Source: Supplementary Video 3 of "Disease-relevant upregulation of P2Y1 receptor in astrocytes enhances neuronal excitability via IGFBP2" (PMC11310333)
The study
The authors use mice engineered to overexpress the P2Y1 receptor, a Gq-coupled receptor for ATP/ADP, only in astrocytes (AstroP2Y1OE), and ask how this affects astrocytes and neurons.

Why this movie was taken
It is part of the dual-colour calcium imaging of both cell types at once. An acute hippocampal slice from an adult male mouse is filmed by two-photon microscopy in the stratum radiatum of CA1, in a single optical plane. Magenta is jRGECO1a, a calcium indicator in neurons; green is GCaMP6f, a calcium indicator in astrocytes; each brightens when calcium rises. The movie merges Videos 1 (neurons) and 2 (astrocytes). The slice is probably AstroP2Y1OE, but the video legend does not give the genotype. The Schaffer collaterals are stimulated electrically (in the matching figure: 40 Hz, 2.5 s, 0.06 mA, frames 101 to 108, about 30 s in), with the electrode about 250 to 300 µm from the field; closed circles are drawn on the movie during stimulation. One frame every 0.3 s; the printed clock runs from 0.0 to 89.7 s. Scale bar 20 µm.

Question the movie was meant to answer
Does calcium change in neurons and in astrocytes around the stimulation, and if so when, where and for how long in each?

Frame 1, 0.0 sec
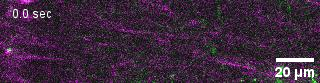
In CA1 stratum radiatum, pyramidal neurons spread their apical dendrites among Schaffer collateral axons from CA3, and astrocytes wrap fine processes around the synapses between them. When the collaterals fire they release glutamate, which depolarises the dendrites and lets calcium in through NMDA receptors and voltage-gated channels, within milliseconds in other preparations. Astrocytes usually respond over seconds: transmitters and ATP/ADP act on Gq-coupled receptors such as P2Y1, and IP3 then releases calcium from the endoplasmic reticulum. Extra P2Y1 could make astrocytes more responsive to ATP/ADP, though this slice's genotype is not stated. The coming 40 Hz train tests whether each cell type responds, and in what order.

Now, 30 s before the train, the tissue looks close to rest. Neuronal jRGECO1a is dim and diffuse, with a few thin, roughly parallel processes standing out, probably dendrites crossing the optical plane. Astrocytic GCaMP6f is confined to small scattered patches, one of them a rounded spot a few micrometres across in the close-up, perhaps a process or part of a soma; most of the astrocyte territory stays dark, as expected at low resting calcium. A single frame cannot separate a spontaneous astrocyte event from steady indicator brightness, so these patches serve as the baseline.

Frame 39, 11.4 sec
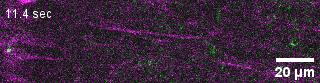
At least two neurons are firing on their own, well before the train. One thin process, probably an apical dendrite or one of its branches, lights up in jRGECO1a at 3.9 s along at least 70 µm, and is back near its faint baseline by 5.7 s. It fires again at 10.8 s, about half as strongly, and is already fading at 11.4 s. A second dendrite, about 16 µm away at the field edge, flashes at 1.5, 6.0 and 10.8 s. The diffuse signal between dendrites stays flat, so these are single-cell events more than a network volley. Calcium rising along the whole visible length suggests back-propagating action potentials opening voltage-gated calcium channels, though a dendritic spike is possible; a single active synapse would give a more local signal.

Astrocytes show no matching response. One GCaMP6f patch persists throughout, so it is probably steady indicator brightness. Small patches come and go independently of the neurons, for about 1 to 1.5 s each: one at 8.4 s and another at 11.4 s, about 35 to 45 µm from the steady patch. They are probably spontaneous microdomain events. The pre-stimulus baseline therefore already includes transients in both cell types.

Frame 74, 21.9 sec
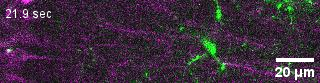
Astrocytes are now raising calcium spontaneously, about 8 s before the train. Small GCaMP6f events come first: a curved process flickers from 12.3 s, peaks at 17.1 s and is dark by 18.3 s, and a separate spot flares at 16.8 s. From 17.4 s a cluster of fine branches, probably a second astrocyte's territory, becomes active and stays so. Near the central astrocyte, one process brightens from 18.3 s and a spot on the opposite side, about 10 µm from the soma, from 19.8 s, while the soma is still dim. That spot peaks at 21.3 s; the nearest end of the soma follows at 21.6 s, and by 21.9 s the whole soma, about 10 µm long, and a side branch are bright. Calcium thus begins in processes and reaches the soma about 2 to 3 s later, probably through IP3-driven store release. Astrocytes in mouse CA1 in vivo also tend to activate from distal processes to the soma over seconds [PMC11089000].

Neurons show no matching volley. The first dendrite fires weakly at 20.7 s and the edge dendrite at 14.7 and 19.8 s, but the astrocytic processes were already active. Basal ATP/ADP acting on P2Y1 could contribute, but this movie cannot identify the trigger.

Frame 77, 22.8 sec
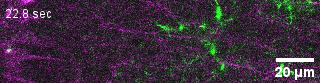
The central astrocyte's calcium retreats from one end of its soma while neighbouring processes are just switching on. GCaMP6f fills the soma at 22.2 s, then falls by more than half in the end facing those processes by 22.8 s, whereas the other, compact end dims only modestly. The side branch stays bright until 22.5 s, then collapses with the soma. Beyond the retreating end, a spot strengthens at 22.2 s. Process segments on both sides of it appear faintly at 22.5 s and are clear by 22.8 s, making a broken line of activity about 25 µm long. A thick process and the spot near the compact end are rising again too.

Release therefore looks staggered between compartments, probably because IP3-driven release ends locally, with SERCA pumps refilling the store, as it starts elsewhere. Whether those processes belong to this cell is unclear. The somatic fall is fast for an astrocyte, but the dendrite lying beside the soma keeps its brightness, so a change in local calcium is more likely than a focal shift. Neurons show no volley.

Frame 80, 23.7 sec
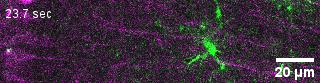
The central astrocyte's soma and its side branch regain a high-calcium signal, while the processes beyond the soma's opposite end lose theirs. GCaMP6f strengthens first in the compact end of the soma at 23.1 s and spreads to fill it by 23.4 to 23.7 s. The side branch, about 11 µm long, is clear by 23.4 s, brighter away from the soma than next to it, and is visibly joined to it by 23.7 s. The broken line of process segments fades from 23.4 s, its far end first and the segment nearest the soma last.

The soma thus dips and recovers within about 1.5 s. Renewed IP3-driven store release could do this, although it is unusually fast for an astrocyte soma. A rhythmic focus shift would also make parts appear and vanish, but the dendrite beside the soma, the diffuse neuronal signal and a fixed spot visible in both channels stay steady, and the astrocytic compartments rise at different moments. Local calcium oscillations are therefore the better reading. Neurons show no volley, and the train is still about 6 s away.

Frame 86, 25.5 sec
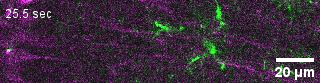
The central astrocyte's somatic calcium is falling again while a process segment about 25 µm away rises. GCaMP6f fills the soma at 24.0 s, then fades over about 1.5 s from the end facing those processes, staying brightest where the side branch joins. That branch weakens slightly around 24.3 to 24.6 s but persists. The distant segment, the far part of the earlier broken line, is clear by 25.2 s and brightest at 25.5 s. A nearer patch peaks around 24.6 to 24.9 s, then fades. The thick process dips at 24.3 s and is bright again by 24.9 s, gaining signal toward the soma. The spot beyond the compact end of the soma dips at 24.9 s and recovers.

Each compartment therefore keeps its own rhythm, as expected if IP3-driven release and reuptake run out of step in different parts of the cell. Neighbouring neuronal processes hold both position and brightness, so a focal shift is unlikely to produce these exchanges. Only individual dendrites flicker, one field-edge dendrite flashing at 24.6 s, and there is no volley, so astrocyte activity still precedes the train by over 4 s.

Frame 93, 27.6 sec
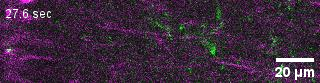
The central astrocyte's spontaneous calcium episode is subsiding after a third somatic surge. GCaMP6f refills the soma, peaks at 26.4 to 26.7 s, about 2.5 s after the previous peak, then falls until mainly the end where the side branch joined stays visible at 27.6 s. The branches do not follow the soma: the side branch, and a second one linking the soma to the spot beyond it, fade while the soma is still rising. The distant segment weakens by 26.4 s, returns at 27.0 s and then weakens too.

By 27.6 s soma, branches and the thick process are all dimmer, while the neuronal processes keep their brightness. This favours a real decline, probably as IP3-driven release wanes and SERCA and plasma-membrane pumps clear calcium. A fine patch about 30 µm from the soma appears at 26.1 s and is fading by 27.6 s, perhaps a local microdomain event.

Neuronal dendrites only flicker. With the train about 2 s away, the astrocyte is nearing baseline but has not fully reached it.

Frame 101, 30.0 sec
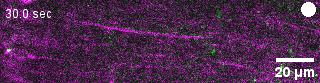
The train has begun, and the neurons respond at once: jRGECO1a rises within a single 0.3 s frame, between 29.7 and 30.0 s. The first dendrite brightens by about 70% along at least 65 µm, and a short segment in a quiet part of the field by as much. Two other dendrites gain about 35 to 40%, and the dendrite beside the central astrocyte and the cells at the edge of the cell layer about 20%. The diffuse signal between dendrites, probably many fine dendrites and spines, rises by about a quarter. Unlike the earlier single-cell transients, this is a network response: all the dendrites join, to different degrees. Glutamate from the driven collaterals probably opens NMDA receptors and depolarises dendrites enough to open voltage-gated calcium channels; the long bright stretch suggests a dendritic or back-propagating spike.

The central astrocyte does not join this first response. GCaMP6f had partly refilled the soma at 28.5 to 28.8 s and briefly marked a thin process about 10 µm long. Both then faded, leaving a small somatic spot at 30.0 s, so the astrocyte meets the train near baseline.

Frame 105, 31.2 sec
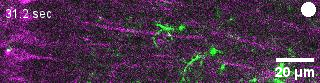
Astrocytes now join in, about a second after the neurons and while the train is still running. GCaMP6f is still sparse at 30.6 s. Weak patches appear at 30.9 s, and by 31.2 s two branched structures are bright: a cluster about 17 µm across beside the first dendrite, and a process about 20 µm long joined to the compact end of the central astrocyte's soma, which lights up in the same frame. Smaller spots nearby brighten too. Near-simultaneous onset at separate sites suggests a shared trigger, not a wave spreading from one point. Glutamate and ATP/ADP from the driven tissue probably activate Gq-coupled receptors, P2Y1 perhaps among them, and IP3 then releases stored calcium. Earlier spontaneous events mean coincidence cannot be excluded.

The first dendrite and the diffuse jRGECO1a peak at 30.0 to 30.3 s and sag by 31.2 s but stay above rest, perhaps through synaptic depression or spike attenuation. A pyramidal cell body narrowing into its apical dendrite, at the edge of the cell layer, keeps getting brighter instead, so neuronal activity is sustained but uneven. Dendrites hold position, so a focal shift is unlikely to explain the astrocytic rise.

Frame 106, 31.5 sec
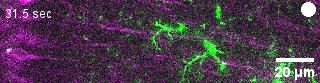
The central astrocyte's calcium rise now fills its soma, about 1.5 s after the neurons responded and with the train still running. At 31.2 s GCaMP6f marked a process and only the compact end of the soma; by 31.5 s the soma is bright along about 11 µm and visibly joined to that process and to a short branch on the opposite side. Calcium thus crosses the soma from the end where the process joins, as it did in the first spontaneous rise. That fits IP3-driven release starting near active synapses and recruiting somatic stores, though process and compact end rose in the same 0.3 s frame, so this movie cannot show that the process led.

The cluster beside the first dendrite brightens further, and its curved branch becomes clearer. A separate process about 8 µm long, barely visible before, switches on, as do fine branches about 30 µm away, and faint GCaMP6f appears between these structures, perhaps in fine processes. The first dendrite's jRGECO1a weakens further, but the pyramidal cell body at the edge of the layer keeps brightening, so neurons differ from one another while the astrocytic response grows.

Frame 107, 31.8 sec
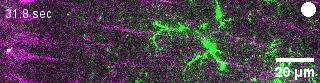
Astrocytic calcium is spreading through more of the tissue as the train continues, now filling gaps between structures that were active separately at 31.5 s. The process that had just switched on brightens, joins a spot that lay beyond its tip and ends in small fine branches. GCaMP6f now marks about 14 µm of it, up to the field edge, so the 8 µm segment was only part of a longer process, perhaps from a neighbouring astrocyte. A patch between it and the cluster strengthens, faint signal fills in between the cluster and the central soma, and fine branches about 30 µm away become clearer.

Continued transmitter and ATP/ADP release probably recruits finer processes through IP3-driven release, perhaps with some calcium entry. Whether calcium crosses between cells, for example through gap junctions, cannot be told here.

The central soma, its side branch and the curved branch are all bright, so most of the territories that responded first are near their maximum together, less than 2 s after the train began. In neurons, jRGECO1a stays raised in all the visible dendrites, with no new volley.

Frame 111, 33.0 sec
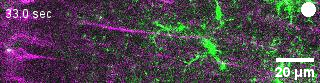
Astrocytic calcium is now recruiting a more distant territory while the thinnest branches of the first response begin to dim. About 45 µm from the central soma, at the field edge, a few GCaMP6f patches appear at 32.1 s. A straight process about 10 µm long joins them by 32.4 s, and the patches thicken into a dense cluster by 32.7 to 33.0 s, probably a neighbouring astrocyte's processes. It half-rises at 32.1 s, against 31.2 s for the first structures and about 31.5 s for most sites within 25 µm of the soma, perhaps because it gets less transmitter or ATP/ADP, or responds more slowly. Diffuse signal in the tissue between had risen slightly earlier, so a signal passed between astrocytes is also possible. The curved branch beside the first dendrite loses about a third of its rise by 33.0 s and the side branch about a quarter, whereas the central soma stays bright.

The first dendrite's jRGECO1a, weak until 32.7 s, brightens along at least 65 µm by 33.0 s, so renewed spiking is likely. By the figure's timing the train should have just ended, yet its marker persists, so whether this spiking is driven or an after-discharge is unclear.

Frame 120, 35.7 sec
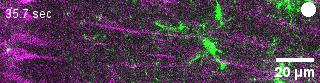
Astrocytic calcium is now in a sustained phase, with fine processes recovering before larger compartments although stimulation continues. GCaMP6f stays bright in the central soma, the spot joined to it and the neighbouring thick process. The curved branch beside the first dendrite loses half its rise by 34.8 s, and the central astrocyte's side branch declines steadily through the whole interval, to about half by 36 s; fine patches in the distant territory thin more slowly. Fine processes probably clear calcium faster because of their high surface-to-volume ratio, while continued IP3-driven release may hold the soma up. The soma is near the top of the display range, so its own early decline could be partly hidden.

Neurons do not fade while the marker is on. After sagging in the second second, the first dendrite's jRGECO1a fluctuates around its initial level. A dendritic segment about 15 µm long, raised since the first stimulated frame, becomes a little brighter by 35.7 s, and the pyramidal cell body at the edge of the layer keeps climbing. Drive therefore continues. The marker is still on more than 5 s after its onset, so the train may last longer here than in the figure; this activity cannot yet be called an after-discharge.

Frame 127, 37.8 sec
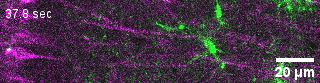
The neurons lose their driven calcium as soon as stimulation ends, while the astrocytes hold theirs. The marker disappears between 37.5 and 37.8 s, so it lasted nearly 8 s. Until then jRGECO1a stays high: the first dendrite is at its strongest around 36.6 s, and the diffuse signal between dendrites has recovered most of its initial peak. Between 37.5 and 37.8 s almost every dendrite and the diffuse signal drop together. Such a shared fall, timed to the marker, fits loss of synaptic drive, with pumps and exchangers clearing calcium, and suggests the fibres were being driven for the whole marked period; the 2.5 s in the figure may describe a different protocol. The pyramidal cell body at the edge of the layer, still at its maximum, has not yet begun to fall, as expected for a thick compartment.

GCaMP6f stays high in the central soma and neighbouring thick process, though a side branch thins. The cluster beside the first dendrite persists, and the distant territory remains active, including a part the marker had hidden. Continued IP3-driven release probably outlasts the synaptic input.

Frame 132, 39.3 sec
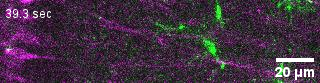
Both cell types are now coming down from the stimulus, the neurons faster. Within 1.8 s of the last stimulated frame, the diffuse jRGECO1a has lost about 80% of its rise and the first dendrite about 70%, falling without a clear rebound, so there is no sign of an after-discharge. The pyramidal cell body at the edge of the layer has lost only about a third, probably because a thick compartment clears calcium more slowly than thin dendrites. A spot on it stays equally bright in the astrocyte channel throughout, so it is probably autofluorescence.

The astrocytes lose calcium from their fine processes first. The central soma and the thick process near it stay bright in GCaMP6f, the soma just beginning to dim at its end facing the first dendrite. The soma's side branch, still clear at 38.7 s, is nearly gone by 39.3 s. The process cluster beside the first dendrite weakens and the distant territory thins. This repeats the earlier pattern of fine processes clearing before the soma, probably as transmitter and ATP/ADP fall and IP3-driven release wanes.

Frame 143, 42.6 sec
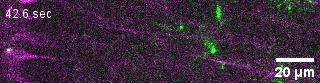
The central astrocyte's soma is now losing its calcium, about 5 s after stimulation ended, so the sustained phase is giving way to recovery. GCaMP6f weakens first at the end facing the first dendrite, which has lost about half its rise by 42.0 s, until mainly a compact spot at the opposite end stays bright at 42.6 s. Earlier spontaneous rises retreated in much the same way. IP3-driven release probably wanes while SERCA and plasma-membrane pumps clear calcium; the persistent spot may partly be resting brightness. The bridge from soma to the small spot beyond this end disappears, and the cluster beside the first dendrite shrinks toward one point. The distant territory thins further, but the neighbouring thick process dims little, so recovery is not synchronous.

The first dendrite's jRGECO1a returns to near baseline without new transients. The dendrite passing near the soma stays slightly above its pre-train level, and the pyramidal cell body at the edge of the layer is still decaying, so residual calcium is being cleared slowly in some neurons; renewed firing need not be invoked.

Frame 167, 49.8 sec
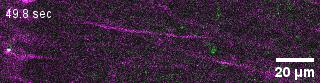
The astrocytes are back near baseline about 12 s after stimulation ended, while a neuron fires again without them. In the central soma, GCaMP6f shrinks to its compact end by 45.0 s and reaches its weak pre-train level by about 47 s, so that remnant is probably mostly resting brightness. The neighbouring thick process falls in step with the soma, both having lost half their rise by about 43.5 to 44 s, and is barely visible by 48 s. The cluster beside the first dendrite and the distant territory also fade almost completely. Clearance therefore takes about 9 s after the train in the large compartments. IP3-driven release has probably waned enough for SERCA and plasma-membrane pumps to prevail.

The first dendrite, faint until 49.5 s, is bright in jRGECO1a along roughly 65 to 70 µm at 49.8 s. Its neighbours do not join, so this resembles the single-cell transients before the train, probably back-propagating spikes, and no astrocytic rise accompanies it so far. The dendrite near the soma stays visible throughout, so its signal is mostly resting brightness.

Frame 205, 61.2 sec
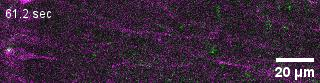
The tissue has settled into its resting pattern: single neurons fire now and then, and the astrocytes show only small, scattered calcium events. In the first dendrite, jRGECO1a drops from its 49.8 s peak to near its faint baseline by 51.0 s. It fires once more at 58.2 s, again along about 65 to 70 µm and fading within about 1 s, while the diffuse signal between dendrites stays flat. These brief, single-cell time courses fit a few back-propagating spikes, with pumps and exchangers then clearing the calcium. The dendrite near the central soma keeps about the same brightness, so its signal is probably mostly resting.

The central astrocyte answers neither discharge: its GCaMP6f stays a weak compact spot throughout, which supports reading that remnant as resting brightness. Small patches appear elsewhere, about 30 µm away at 51.3 s and about 20 µm away from 57.6 to 60 s, the latter already rising before the second discharge. Several more appear about 25 to 35 µm away at 61.2 s. These are probably spontaneous microdomain events, but the last group could equally be the start of a larger rise.

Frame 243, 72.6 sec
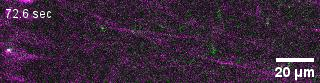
The astrocytes stay near rest, with only brief local calcium events in their processes. The patches at 61.2 s did not grow into a larger rise: one lasts to about 63 s and they have faded by 65.1 s, when a separate small spot flares at the field edge; it is gone by about 67.5 s. The clearest event starts about 40 µm from the central soma. A GCaMP6f spot appears at 66.6 to 66.9 s, a process about 10 µm long is bright there by 68.7 s, and it is dark by 70.8 s. Another patch lights up briefly some 15 to 20 µm from it around 70.5 s, and small ones follow until 72.6 s. These are probably separate microdomain events, fed by local IP3-driven release or calcium entry, although a link between them cannot be excluded. The central soma remains a weak spot, so none recruits it.

Neurons are quiet. The first dendrite stays at its resting jRGECO1a level throughout, the dendrite at the field edge flashes once at 65.7 s, and there is no network volley. The astrocytic events therefore need no network discharge to start.

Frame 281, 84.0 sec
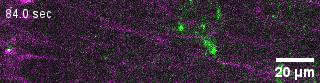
The central astrocyte is raising calcium again without stimulation, about 44 s after the train ended. It stays near rest through 80.1 s, with its soma only a weak GCaMP6f spot, while small patches about 45 µm away at 76.5 s and about 30 µm away at 78.0 s come and go, probably microdomain events. A faint process site near the soma flickers at 80.4 to 80.7 s. Then, between 81.6 and 82.2 s, the compact end of the soma, the spot about 10 µm beyond it and two process sites 15 to 20 µm away brighten almost together. The soma dips at 83.1 s and refills, so that by 84.0 s signal covers about 10 µm of it; another process site is bright, while the spot beyond the soma is gone and one process dims.

This resembles the episode before the train, with release, probably IP3-driven, staggered between compartments, although here the compact end of the soma is among the first large rises. The outlying sites' shared timing suggests, but does not prove, that they belong to this cell. Neuronal dendrites hold position and brightness, which argues against a focal shift, and no volley triggers the rise. Basal ATP/ADP acting on P2Y1 could contribute, but this is untested here.

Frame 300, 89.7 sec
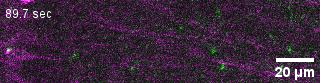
The central astrocyte's second spontaneous calcium episode spreads into more processes, and its soma then subsides. A side branch about 7 µm long by the soma's compact end switches on at 84.6 s, and a branched cluster about 25 µm away at 84.9 s, while the soma's opposite end is already dimming. By 85.8 s the side branch is gone, the cluster has thinned and the soma has shrunk to its compact end; soma and cluster partly recover around 87.0 s, then fade to a weak somatic spot by 89.7 s. The outlying process spot stays bright until about 87.3 s. The spot about 10 µm beyond the soma, quiet since 83 s, instead flares at 89.1 to 89.4 s and is still raised in the last frame, so compartments recover separately and the recording ends before the cell is fully at rest. IP3-driven release probably flickers before SERCA and plasma-membrane pumps prevail.

Neurons show no volley in jRGECO1a. Overall, neurons responded to the train within one frame and astrocytes about 1 s later, with calcium outlasting stimulation by several seconds; yet similar astrocytic rises occurred without it, so one trial cannot prove causation.

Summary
In CA1 stratum radiatum, Schaffer collaterals excite pyramidal dendrites, and astrocytes sense transmitter and ATP/ADP, probably through Gq-coupled receptors that release stored calcium via IP3. Before stimulation, one dendrite fired in jRGECO1a at 3.9, 10.8 and 20.7 s, and another at the field edge more often. Astrocytes raised GCaMP6f spontaneously from about 17 s. The central soma joined at 21.6 to 21.9 s, after its processes, and surged repeatedly until about 29 s, its compartments out of step. Nearby neuronal signal stayed steady, so focal shifts are unlikely to explain this. At 30.0 s, stimulation raised neuronal calcium throughout the field within one frame. Astrocytic processes and one end of the central soma followed at 30.9 to 31.2 s, the whole soma by 31.5 s and a more distant territory at 32.1 to 33.0 s. The marker disappeared between 37.5 and 37.8 s, and neuronal signal fell at once. Astrocytic calcium left fine processes first, then the central soma and the thick process by about 47 s. The first dendrite fired alone at 49.8 and 58.2 s. The central astrocyte had another spontaneous episode from 81.6 s; one of its sites was still active at 89.7 s.

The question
The movie answers it partly. Timing is clear: jRGECO1a rises between 29.7 and 30.0 s in all the visible dendrites, by about 20 to 70%, in the cell layer and diffusely. Dendrites sag slightly after 1 s, recover and stay high until the marker ends; the diffuse signal is then about 80% down within 2 s, and a pyramidal cell body decays more slowly. GCaMP6f rises about 1 s after the neurons (30.9 to 31.5 s) and spreads by 33.0 s. The thinnest branches lose half their rise before stimulation ends (34.8 to 36.0 s), the soma and thick process at about 42 to 44 s, with recovery 5 to 9 s after the marker. The soma is near the top of the display range, so its plateau may be exaggerated. Causation is less clear, because similar astrocytic rises occur without stimulation (21.9 and 84.0 s). This is one trial in one plane, of uncertain genotype, and the marker lasts nearly 8 s rather than the figure's 2.5 s. The movie cannot show that P2Y1 is involved.

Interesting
1. The central astrocyte has spontaneous episodes, about a minute apart, that use many of the sites active during stimulation, and within them its soma and processes surge every 2 to 3 s out of step. Tonic ATP/ADP acting on P2Y1 could drive them; in kindled rat hippocampus, blocking P2Y1 reduced slow spontaneous astrocytic transients, though not in controls [PMC6277884]. I am confident of the episodes, not the cause. Test: longer baselines in both genotypes, with the P2Y1 antagonist MRS2500, tetrodotoxin or IP3R2 deletion.

2. One dendrite's isolated discharges (3.9, 10.8, 49.8 and 58.2 s) are not followed within 3 to 4 s by a broad astrocytic rise, although the network response is. The one at 20.7 s falls within an astrocytic episode already under way. Astrocytes may need input from many synapses. Confidence is moderate, as there are few events and spiking is inferred. Test: patch that neuron, evoke graded spike numbers, and compare with graded collateral stimulation.

3. Fine processes lose calcium before the central soma, and the distant territory responds about 0.6 to 1 s after the first astrocytic structures. Surface-to-volume ratio could explain the first, and weaker input or signalling between astrocytes the second. I am fairly confident of the order and unsure of the mechanisms. Test: fast volumetric imaging with a structural marker, SERCA inhibition and connexin deletion.

